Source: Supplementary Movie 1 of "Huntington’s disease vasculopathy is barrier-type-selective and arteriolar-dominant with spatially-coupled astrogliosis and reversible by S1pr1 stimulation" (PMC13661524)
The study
The authors use two-photon microscopy through a cranial window in anaesthetised mice to study brain vascular barriers in R6/2 mice, a Huntington's disease model, at 23-24 weeks (late stage). They also test SEW2871, an agonist of the receptor S1pr1.

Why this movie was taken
It belongs to the paracellular permeability assay. Sodium fluorescein (0.376 kDa) was injected into the blood and z-stacks of somatosensory cortex were recorded every 1 min for 30 min. Columns: wild type (WT), R6/2, and R6/2 treated (six daily SEW2871 injections). Top row: sub-pial volume (0-60 µm below the pia), mainly large surface vessels of the blood-CSF barrier. Bottom row: capillary bed (120-180 µm), mainly blood-brain barrier capillaries. The drawing at left shows these depths. Panels appear to be average projections of each volume; colour (black-blue-purple-orange-yellow-white, 0-2500 arbitrary units) gives fluorescence change from time 0. Scale bars 50 µm. Each panel prints minutes after injection; the clocks restart as the recording loops, and panels may be slightly out of step.

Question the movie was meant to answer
How does tracer fluorescence in the tissue change over time at each depth, and does this differ between the three groups?

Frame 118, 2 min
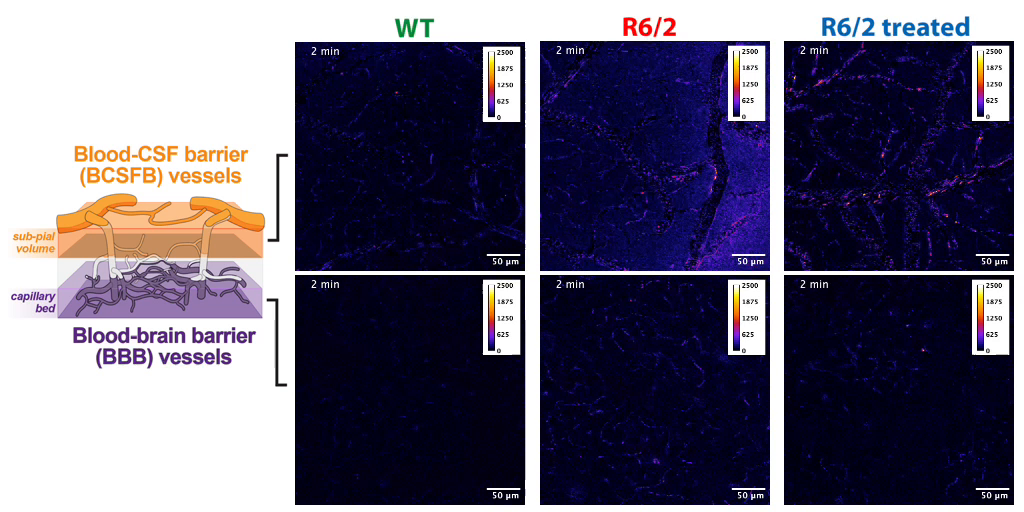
Brain endothelial cells form the barrier under test here. Tight junctions, built from proteins such as claudin-5, seal the clefts between neighbouring cells and normally keep even small polar solutes in the plasma. Sodium fluorescein, at 0.376 kDa, is small enough to slip through a loosened cleft, so its build-up outside vessels mainly reports paracellular leak. In other endothelia, S1pr1 signalling strengthens cortical actin and junctions, which is the rationale for SEW2871.

By 2 min, tracer has probably already begun crossing into the R6/2 sub-pial tissue. A diffuse haze fills the space between vessels and is strongest on one side of a large surface vessel, so the leak or the spread of tracer is uneven. That vessel's lumen looks dark because the map shows change from time 0: its plasma was probably already loaded, and its tracer level has not risen since.

WT tissue stays near baseline at both depths. In the treated mouse, the sub-pial signal is speckled and follows the vessels, with dark tissue between them; this fits fluctuating blood flow or slight movement better than leak. In the R6/2 capillary bed, only short capillary segments stand out, without a clear tissue haze, so barrier failure is not yet evident there.

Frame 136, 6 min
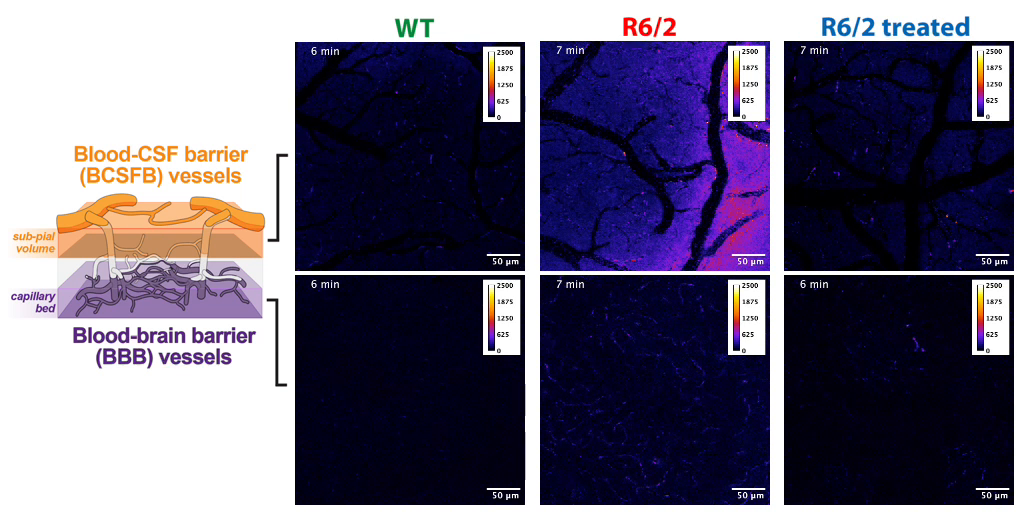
Tracer keeps accumulating outside the vessels in R6/2 sub-pial tissue, as expected if junctions there continue to leak. The rise is steady from 2 to 7 min, and tissue around the smaller branches beside the large vessel now gains roughly 600-700 units, with spots above 800. In brain, a molecule this small should diffuse over a few hundred micrometres in five minutes, so the lasting side-to-side gradient suggests a sustained nearby source, possibly beyond the field. At 5 min, thin rims flash along both walls of the large vessel and are mostly gone by 6 min, which suits brief dilation or movement better than leak.

Large surface vessels darken to clear silhouettes in all three groups, so their plasma tracer is no longer above its time-0 level, probably because of renal clearance and redistribution. The R6/2 tissue gain therefore cannot be explained by more dye in the blood. In the treated mouse, the vessel-associated speckle has faded, supporting the earlier view that it was not leak. WT and treated sub-pial tissue now gain a faint, similar haze of about 35-45 units, so some tracer probably enters there too, much more slowly.

Capillary beds change little: R6/2 still shows faint capillary segments without obvious tissue haze.

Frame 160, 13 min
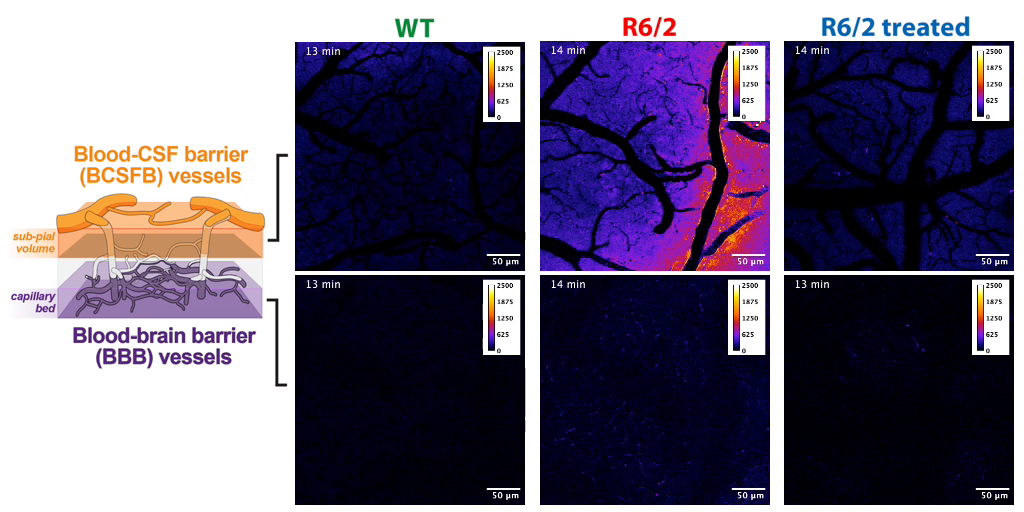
Tracer is still entering R6/2 sub-pial tissue faster than it leaves, and signal now also gathers along vessel walls. From about 11 min, thin bright rims grow along the large surface vessel, perhaps marking tracer in the perivascular space or vessel wall; slight vessel dilation or movement could also produce such an edge. Tissue between the nearby branches reaches roughly 900-1,000 units with speckles above 1,200, perhaps through cellular uptake or local pooling. Across the vessel, tissue more than 100 µm away holds only about 200-300 units, so the gradient persists.

The R6/2 capillary segments fade and leave no clear haze, so they probably reported tracer inside capillaries, which falls as plasma clears. Capillary junctions therefore appear much tighter than those above. Yet so small a molecule should diffuse 100 µm downward within minutes; local retention near the surface, or weaker detection at depth, may explain its absence.

WT and treated sub-pial tissue gain only faint haze, about 55 and 90 units, enough to outline finer vessels, consistent with largely preserved or restored sealing.

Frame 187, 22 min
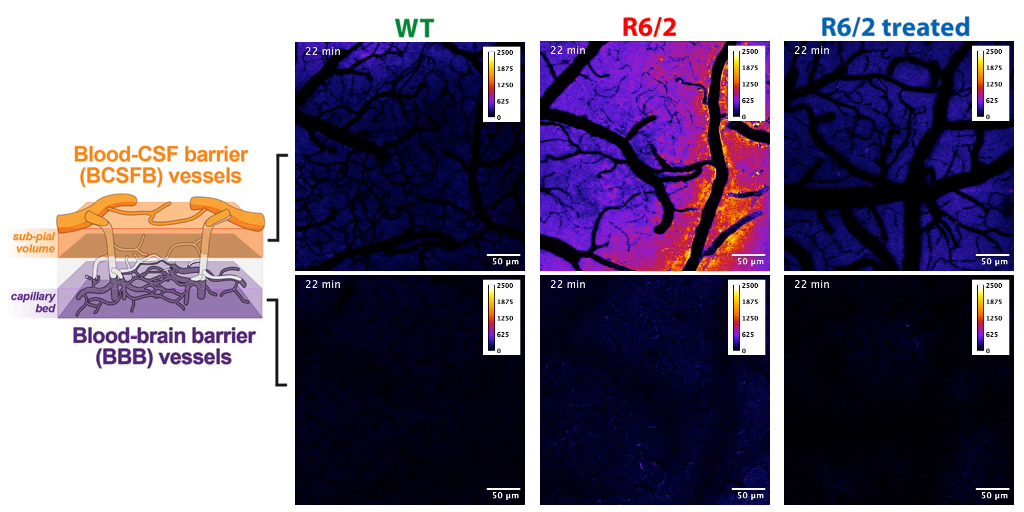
Tracer keeps building up across the whole R6/2 sub-pial field, and the far side of the large vessel now gains as fast as the leakier side. Tissue among the small branches, already loaded by 14 min, rises only to roughly 1,150-1,200 units, so entry there may be nearing balance with outward spread as plasma tracer falls. Across the vessel, the adjoining band climbs to roughly 950-1,150 units, and more distant tissue rises by about half, to around 350-450. This fits diffusion through the extracellular space, plus slower local leak. The gradient still has not flattened, which supports continued entry. Bright foci at the large vessel's bend persist and rims extend again, making a passing flow artefact less likely.

WT and treated sub-pial tissue brighten slightly and similarly, sharpening the fine-vessel silhouettes. In this treated mouse, entry therefore stays close to WT, consistent with S1pr1 agonism protecting junctions.

Deep R6/2 cortex begins to gain a trace of haze, about 50 units, interrupted by a dark band beneath the large vessel; deep WT cortex gains none. This could be weak capillary entry, tracer diffusing from above or scattered light from brighter tissue, so capillary tightness remains uncertain.

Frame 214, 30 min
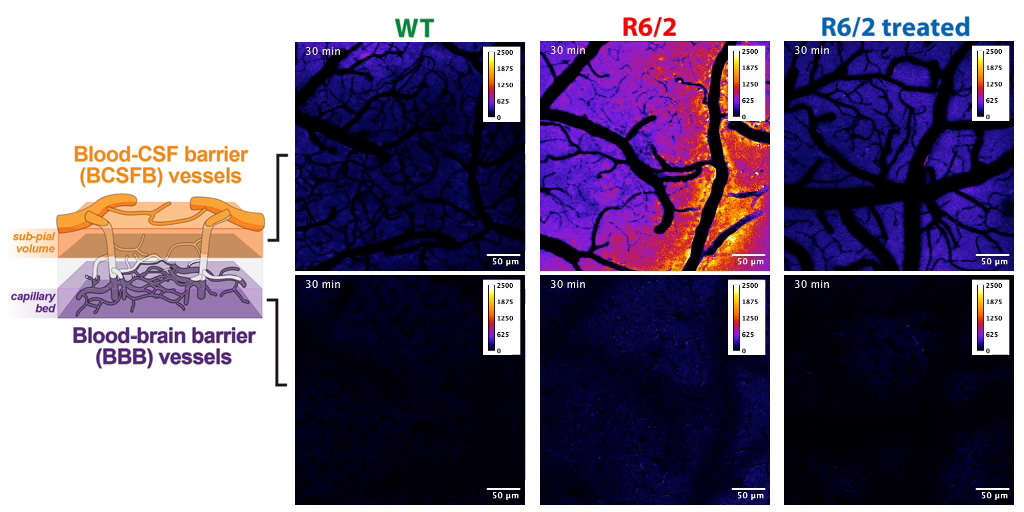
Tracer in R6/2 sub-pial tissue is still rising, but slowly, probably because entry from the falling plasma supply is nearing balance with spread and clearance. Tissue among the small branches averages roughly 1,150-1,400 units, with speckles to about 1,900, while the loaded band across the large vessel widens and nearly matches it beside the wall. The gradient persists to 30 min, falling to about 500 units 150 µm away, so leak or retention remains uneven.

WT and treated sub-pial tissue also creep upward, to medians of about 130 and 230 units. Treated tissue gains more on one side, about 320, and a tiny bright focus builds at a large vessel's wall over the last few minutes, so sealing is strong but perhaps not uniform. SEW2871 probably stabilises endothelial junctions here, but one field per group cannot prove that mechanism.

A very faint deep haze is now clear in R6/2, about 75 units, with fainter patches in the treated mouse. Both are crossed by dark bands matching overlying surface vessels, whose blood probably absorbs light, so capillary leak may be underestimated, especially beneath those vessels.

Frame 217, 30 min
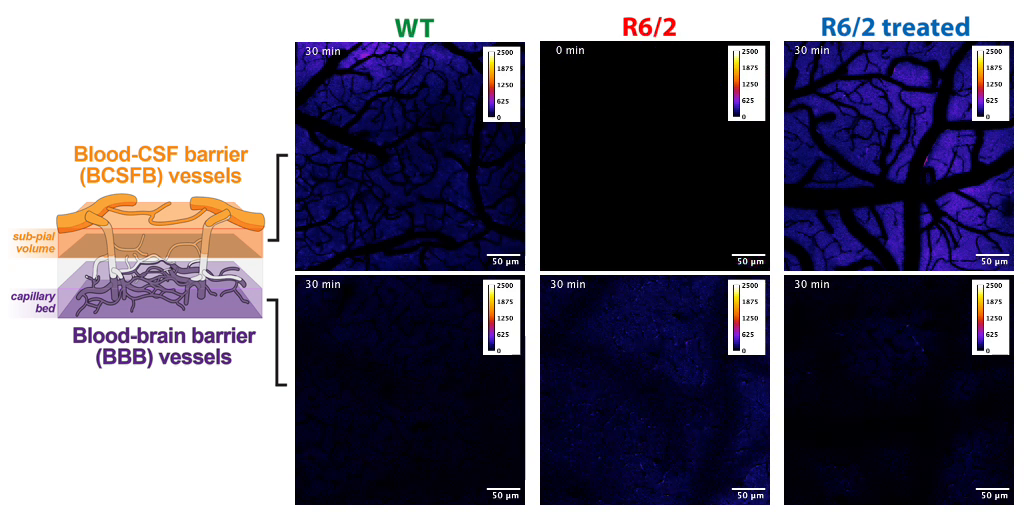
No biological clearance happens here: the R6/2 sub-pial recording has restarted at 0 min, where each pixel is compared with itself, so its tissue reads zero by definition. Tracer that crossed before the first stack is therefore hidden in this baseline, and the map reports only later gain. In an earlier study of this kind, the tracer was injected 1 min before the first recorded plane [PMC6877292].

In WT and treated mice, sub-pial tissue does not change while the clocks stay at 30 min, as expected for the same final map held on display. Treated tissue ends at a median of about 230 units, reaching 300-430 beside the large vessels on one side, against about 130 in most WT tissue and about 350 in one WT patch beside a surface vessel. Treated vessels may therefore keep a modest residual leak, though far below untreated R6/2, whose median is about 690. S1pr1 agonism thus fits substantial but perhaps incomplete junction protection in this field.

The capillary beds do not visibly change, leaving only very faint deep signal in R6/2 and treated tissue.

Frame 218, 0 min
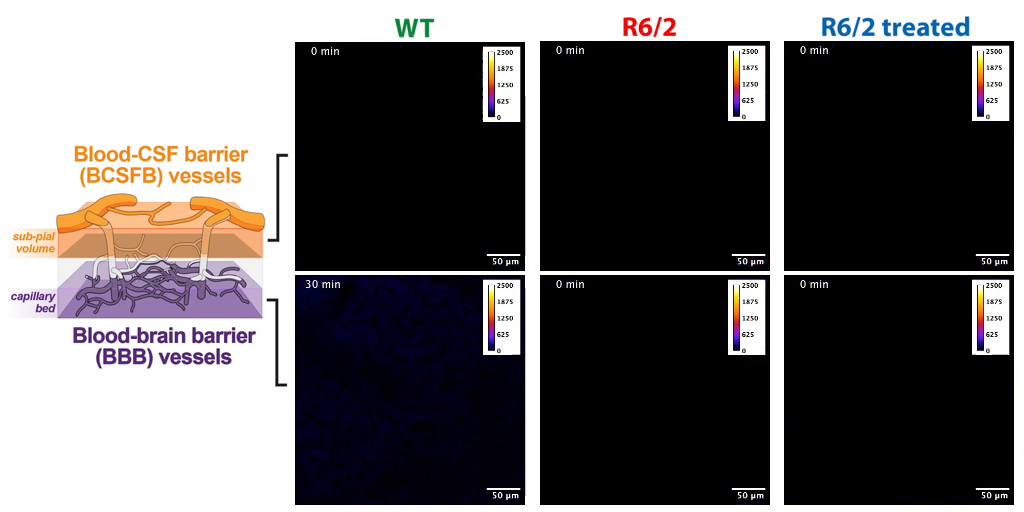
The tissue does not lose tracer here: five of the six recordings have restarted at 0 min, where the change from baseline is zero by definition. Only the WT capillary bed remains at its 30 min endpoint. There, healthy deep cortex reads only about 17 units, no more than its 20 units at 2 min, so no tracer has detectably accumulated around these capillaries. The faint texture, broken by fine winding dark gaps, probably reflects noise around baseline plus capillaries whose plasma tracer has fallen.

This matters as the control for depth. Deep R6/2 cortex, at its own 30 min map, reached about 75 units away from overlying vessels, so its late haze has no match in WT. It could reflect minimal capillary entry, tracer diffusing from above, or scattered light from brighter superficial tissue, and this map cannot separate them. The large sub-pial gain remains the clearest R6/2 barrier defect in these fields.

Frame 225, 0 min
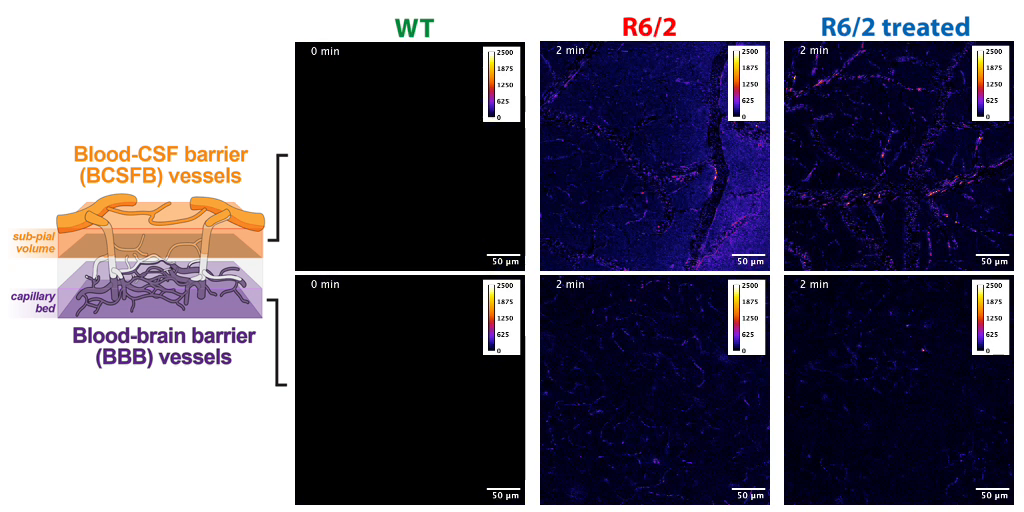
The R6/2 recording is replaying its first two minutes, so this is the same early leak seen again, not a second episode. Between 0 and 2 min, tracer reaches R6/2 sub-pial tissue as a diffuse haze, roughly 200-300 units among the small branches beside the large vessel, 150 just across it and about 50 far away. The later gradient is therefore present from the start, as expected if the source is local and uneven. In the treated mouse at the same clock time, tissue between vessels stays near 25 units and gains remain speckled along the vessels, so early entry is strongly limited there.

A short bright segment already marks the large R6/2 vessel's wall near a branch at 2 min. This early focus could be perivascular tracer, but slight vessel movement remains possible.

Deep capillaries again show only short segments, more in R6/2 than treated. Both WT panels still read 0 min, so they offer no matched comparison here.

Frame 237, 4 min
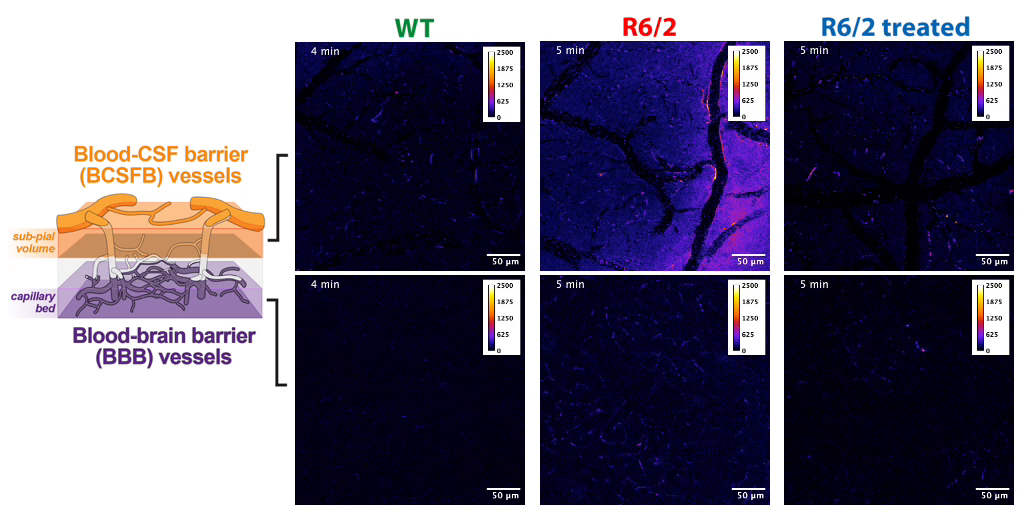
In this replay of the same recordings, R6/2 sub-pial vessels keep leaking while the dye in their blood falls. From 2 to 5 min the branches of the large vessel turn from speckled to dark silhouettes, yet tissue on its leakier side climbs to roughly 450-550 units, and the far side rises only to about 100. Treated vessels darken over the same minutes, and WT vessels, less speckled at the start, darken too. At the matched 4 min reading, treated tissue stays close to WT, near 30 units, against a median of about 140 in R6/2, which supports early protection of junctions.

Between 4 and 5 min, bright rims appear abruptly along stretches of both sides of the large R6/2 vessel. This sudden onset suits slight dilation or displacement at least as well as perivascular filling: if plasma is still brighter than tissue, a widening lumen would produce bright edges.

Deep R6/2 cortex still shows only capillary segments, without clear haze.

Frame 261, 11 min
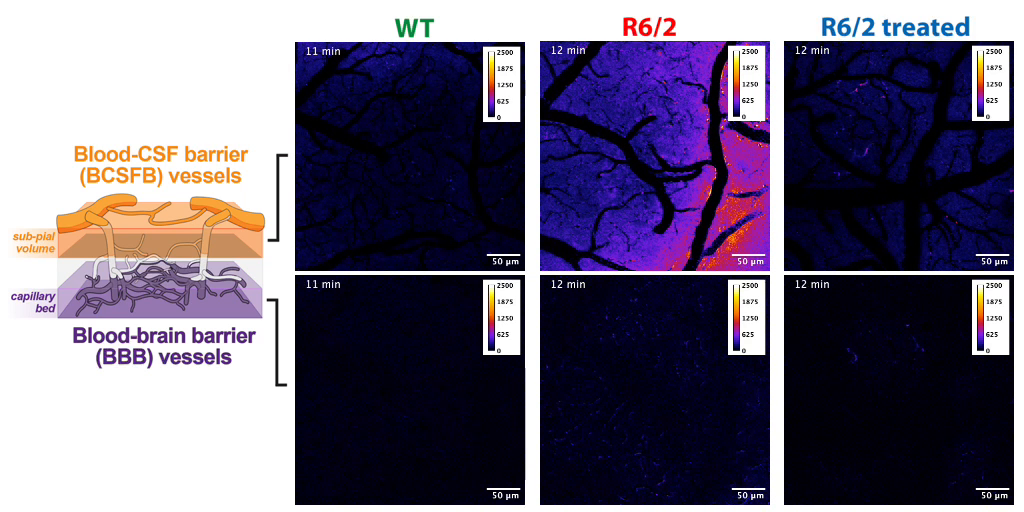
R6/2 sub-pial vessels keep supplying tracer to tissue while their own plasma dye falls. From 5 to 12 min, tissue among the small branches beside the large vessel climbs steadily from about 450-550 to roughly 700-950 units. A fixed speckle becomes clear there by about 7 min and persists from stack to stack, which suits local pooling or cellular uptake better than noise. Across the vessel, the gain is greatest beside its wall, about 600-700 units, and fades to about 200 beyond 100 µm, as expected for spread from the leakier side plus weaker local entry. Fine capillaries also emerge as dark threads against the loading tissue.

The bright rims at 5 min mostly vanish by 6 min, so they fit brief vessel movement or dilation; the separate wall signal building near 11-12 min could be perivascular tracer, though similar movement remains possible.

Treated tissue gains only faint haze, about 80 units against 50 in WT, with a few transient capillary segments. Deep R6/2 capillary segments fade without clear haze.

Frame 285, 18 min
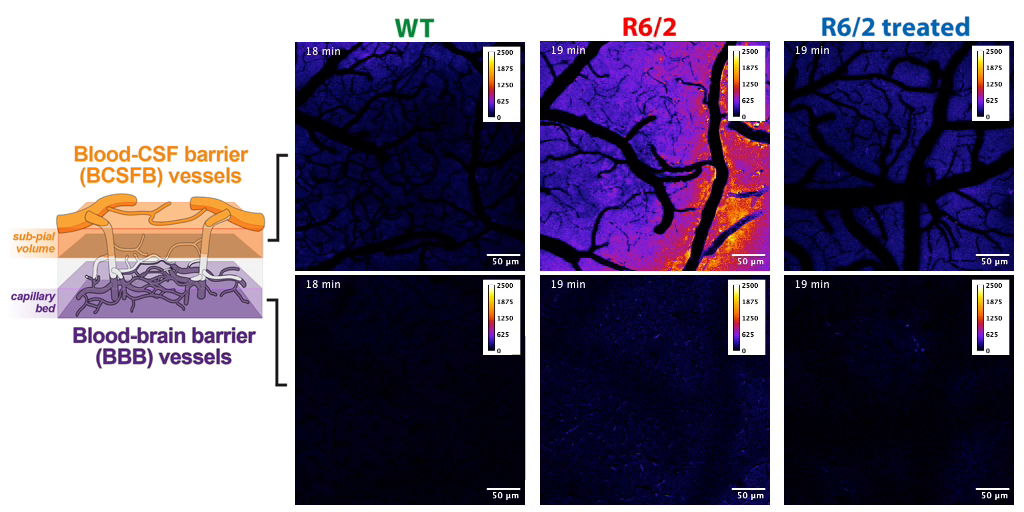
R6/2 sub-pial vessels are still delivering tracer, but tissue on the leakier side fills more slowly. Between 12 and 19 min, tissue among the small branches rises from about 700-950 to 900-1,250 units, while the band beside the wall across the large vessel climbs at an undiminished 50 units per minute and widens. Entry on the leakier side is probably approaching balance with outward diffusion as plasma tracer falls. A small patch farther across the vessel stands slightly above its surroundings throughout, by about 10%, perhaps a weaker local leak.

The rims along the lower large vessel peak near 12-14 min and weaken by 16 min. Brief vessel movement explains this as well as perivascular tracer does, although bright foci persist at the branch bend and by upper vessel walls.

WT and treated tissue gain faint haze, treated slightly more, and the superficial treated capillary segments disappear. Deep R6/2 segments dim over a very faint haze that emerges from about 14-16 min, crossed by a dark band beneath the large vessel; its origin remains uncertain.

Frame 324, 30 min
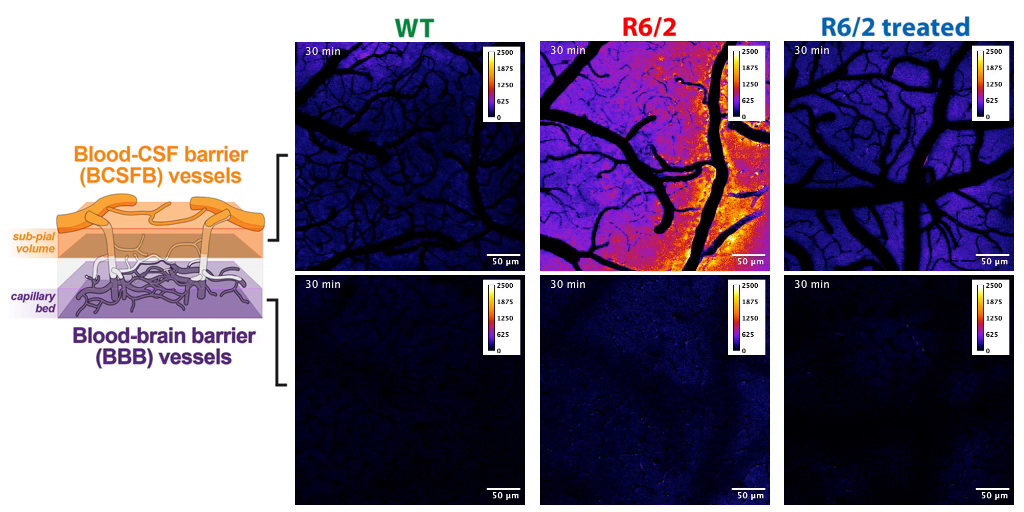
R6/2 sub-pial tissue keeps gaining tracer to the end, even though plasma dye stays below its starting level. The small-branch region still rises modestly, by about 10-15%, with more speckles reaching about 1,500-1,900 units. The clearest change is across the large vessel, where the band beside its wall brightens and turns speckled, from roughly 1,000 to 1,300-1,400 units. Distant tissue gains about a third, reaching about 420-510. So small a molecule should spread widely in 10 min, so the remaining gradient needs continued entry or local retention. With gain beside the wall now equally high on both flanks and falling outward on the far side, the large vessel itself may leak, though spread from the small branches could contribute.

WT tissue has its own local patch beside a surface vessel, which fills steadily through the recording to about 350 units, against about 230 in most treated tissue and 130 in other WT tissue. Modest leak in treated tissue may thus lie near normal variation.

Deep R6/2 segments fade further into faint, vessel-shadowed haze, still without a capillary leak comparable to that above.

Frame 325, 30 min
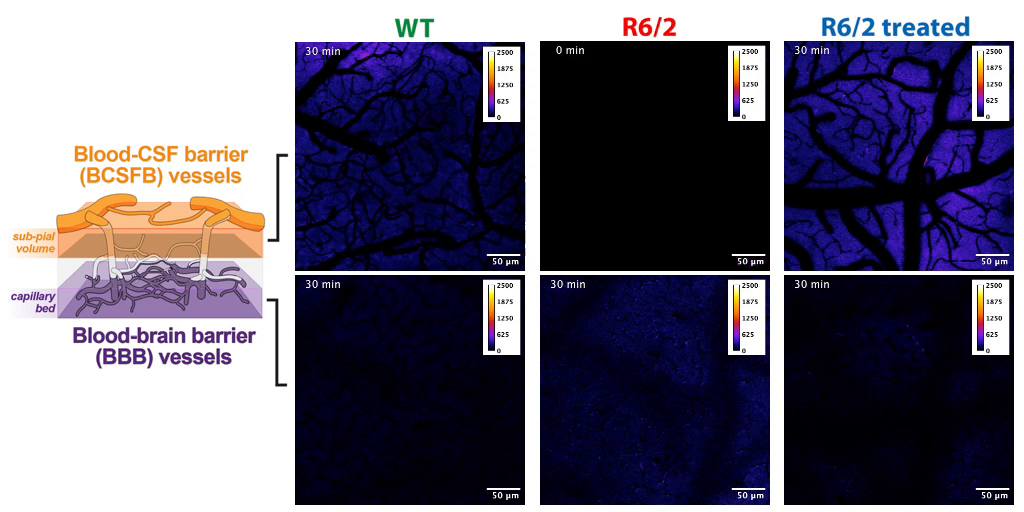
R6/2 sub-pial tissue has not cleared its tracer. Its recording has looped to 0 min, where change from baseline is zero by definition, so the last valid reading is the 30 min map just before. There, even the least loaded R6/2 tissue, far from the large leaky vessel, had gained roughly 420-510 units. That is about four times the level of most WT tissue and above the highest regions in WT and treated tissue, which average about 350 and 320. The R6/2 barrier defect therefore probably extends across the field, though spread from the leakier side could contribute.

WT and treated sub-pial tissue and deep R6/2 cortex do not change while their clocks stay at 30 min, as expected for one final map held on display, so this moment carries no rate. Treated tissue still ends far below untreated R6/2, a median of about 230 against 690 units, consistent with S1pr1 agonism preserving most junctional sealing.

